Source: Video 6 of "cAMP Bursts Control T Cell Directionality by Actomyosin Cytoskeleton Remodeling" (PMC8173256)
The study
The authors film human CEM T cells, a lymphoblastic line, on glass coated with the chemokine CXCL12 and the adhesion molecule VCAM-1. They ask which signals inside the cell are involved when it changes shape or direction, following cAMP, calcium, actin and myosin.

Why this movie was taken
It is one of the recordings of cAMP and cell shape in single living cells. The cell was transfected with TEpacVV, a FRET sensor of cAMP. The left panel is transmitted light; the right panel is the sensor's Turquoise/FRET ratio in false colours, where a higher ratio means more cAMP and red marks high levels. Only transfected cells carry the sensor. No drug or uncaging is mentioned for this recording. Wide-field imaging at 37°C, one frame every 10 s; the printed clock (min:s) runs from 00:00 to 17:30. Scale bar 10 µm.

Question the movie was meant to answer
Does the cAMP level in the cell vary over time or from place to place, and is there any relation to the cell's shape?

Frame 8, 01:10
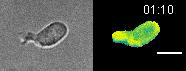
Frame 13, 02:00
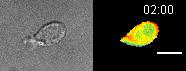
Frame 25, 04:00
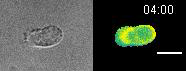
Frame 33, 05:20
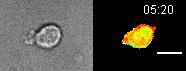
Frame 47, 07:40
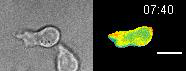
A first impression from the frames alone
Five spontaneous cAMP pulses locked to front build-up and collapse, in a cell that barely translocates. Seen: the ratio peaks near 02:10, 05:20, 08:45, 12:40 and 16:00 with no reported stimulus. Fronts shorten as whole-cell cAMP climbs. New lobes appear late in each fall or at the low. The body ends close to where it began. Shape alone cannot explain the ratio, because the compact cell is high at 02:30, 06:00 and 13:00 but low or moderate at 03:00, 07:00 and 14:00. Inference: each whole-cell pulse may act as a reset that ends protrusion, so the cell cycles in place instead of migrating. Alternatives are that cAMP merely reports collapse, or that another variable affecting the fluorophores, such as pH, oscillates with shape.

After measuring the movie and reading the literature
Rhythmic cAMP pulses accompany T cell front collapse
A T cell that stays in place extends and retracts a front about every three and a half minutes, each time with a pulse of the signal molecule cAMP that starts to rise while the front is still growing and peaks about 50 seconds after the cell is longest; the source paper already reports and plots this for this very cell.

The tests that would settle cause (a cAMP clamp, an actin block, a cAMP-insensitive sensor) cannot be run on these movies, and I found none of them for oscillating cells in the paper. The coupling in this one cell also fails a strict surrogate test (p = 0.06). What follows rests on repeated cycles and on the paper's larger sample.

The first reader saw five spontaneous cAMP pulses tied to front growth and collapse in a cell that stays in place. All 5 of 5 are there, at 2:00, 5:20, 8:40, 12:30 and 16:00. Ratio and elongation share a 213 s period. The cell makes 27 µm of path for 1.0 µm of net displacement.

The phase needs a correction. The reader wrote that fronts shorten as cAMP climbs. In 4 of 4 complete cycles the rise starts while the cell still lengthens, and 36-56% of it is over when the cell is longest. By a stricter threshold the lead is only 10-40 s. In 5 of 5 pulses cAMP peaks 40-60 s after maximum length. New fronts start late in the fall, as the reader said. Shape alone does not set the ratio.

In other movies, pulses with a compact cell after them appear in 2 of 2, but a regular rhythm in 0 of 2. In Video 5 clear lengthening comes before 2 of 3 pulses; one pulse lacks it, and some elongations bring no pulse. That counts against stretch as a sufficient trigger.

The movie itself shows timing, not cause. The paper adds a test: caged cAMP released at the front raises retraction, after about 49 s in 21 cells. I saw 1 case and 1 control. This supports the pulse as a signal that helps end a protrusion. It does not show why this cell fails to migrate, since migrating cells also pulse and then turn. pH effects on the sensor remain untested.

None of this is new. Fig 3D uses this movie and states five cycles; Fig 4A plots cAMP and roundness for it with a 50 s offset; 29 cells have a mean period of 211.8 s. The Discussion proposes the stretch-cAMP-retraction loop. I read the supplement text, but its figure images could not be opened. Shape rhythms in T cells are also known in 3D. The finding is real and already published, so I score it low.

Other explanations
1. Shape-free cAMP clock (cyclase/phosphodiesterase) drives shape. For: period 211.8 ± 11.7 s in 29 cells; elongations without a pulse, and a pulse without elongation, in Video 5. Against: lengthening begins before the cAMP upturn in 4 of 4 cycles, though at a fixed period lead and lag cannot be separated. About 40%.
2. cAMP only reports collapse. Against: the rise begins before the longest shape in 4 of 4; uncaging makes fronts retract. About 5% as sole role.
3. pH, optical or thickness artefact. Against: compact and elongated cells span nearly the same ratio range; core-only and whole-cell ratio agree, r = 0.987. pH is untested. About 10%.
4. Calcium drives both. Against: supplementary text for Fig S4C reports no calcium variation at cAMP rises, two examples; I did not see the figure. About 5%.
5. A passing neighbour causes the pulses. Against: 2 of 5 peaks (120, 320 s) come before it enters at about 6:10-6:30; intervals 200, 200 before and 230, 210 after. About 2%.
These overlap and are not exclusive.

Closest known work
Nearest: PMC8173256 (source, opened). Same cell, same five cycles, same period, same lag, plus uncaging. Nothing of the finding is left as new; what I add is only the timing of front growth against the cAMP rise in 4 cycles, already contained in the Fig 4A curves.
PMC9090490 (opened, passages): shape oscillations of about 100 s in migrating T cells in 3D. Same: periodic T cell shape. Differs: no cAMP in the passages found, translocating cells.
PMC9361040 (review, opened, passages): PKA fluctuations control RhoA and protrusion/retraction cycles, citing Tkachenko 2011 (not opened). Differs: local edge cycles, no whole-cell T cell pulses in the passages found.
PMC4900667 (abstract only): membrane tension limits actin assembly in neutrophils; no cAMP in the abstract.

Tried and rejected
Single-cell significance: surrogate test p = 0.06, not claimed. 
Front lead as a constant feature: front minus body averaged only +3.5 units; the front is not higher all the time.
Stretch as a sufficient trigger: counter-cases in Video 5, so its probability was lowered. That segmentation has a jump in area near 480 s (967 to 570 px), which weakens length values around the 530 s pulse.
Sensor area as shape measure: less clean than axis length.
Edge artefact: rejected by the eroded core. Neighbour trigger: rejected by earlier cycles.
Searches found no separate paper on cAMP oscillations in migrating T cells, but cover only open titles and abstracts.

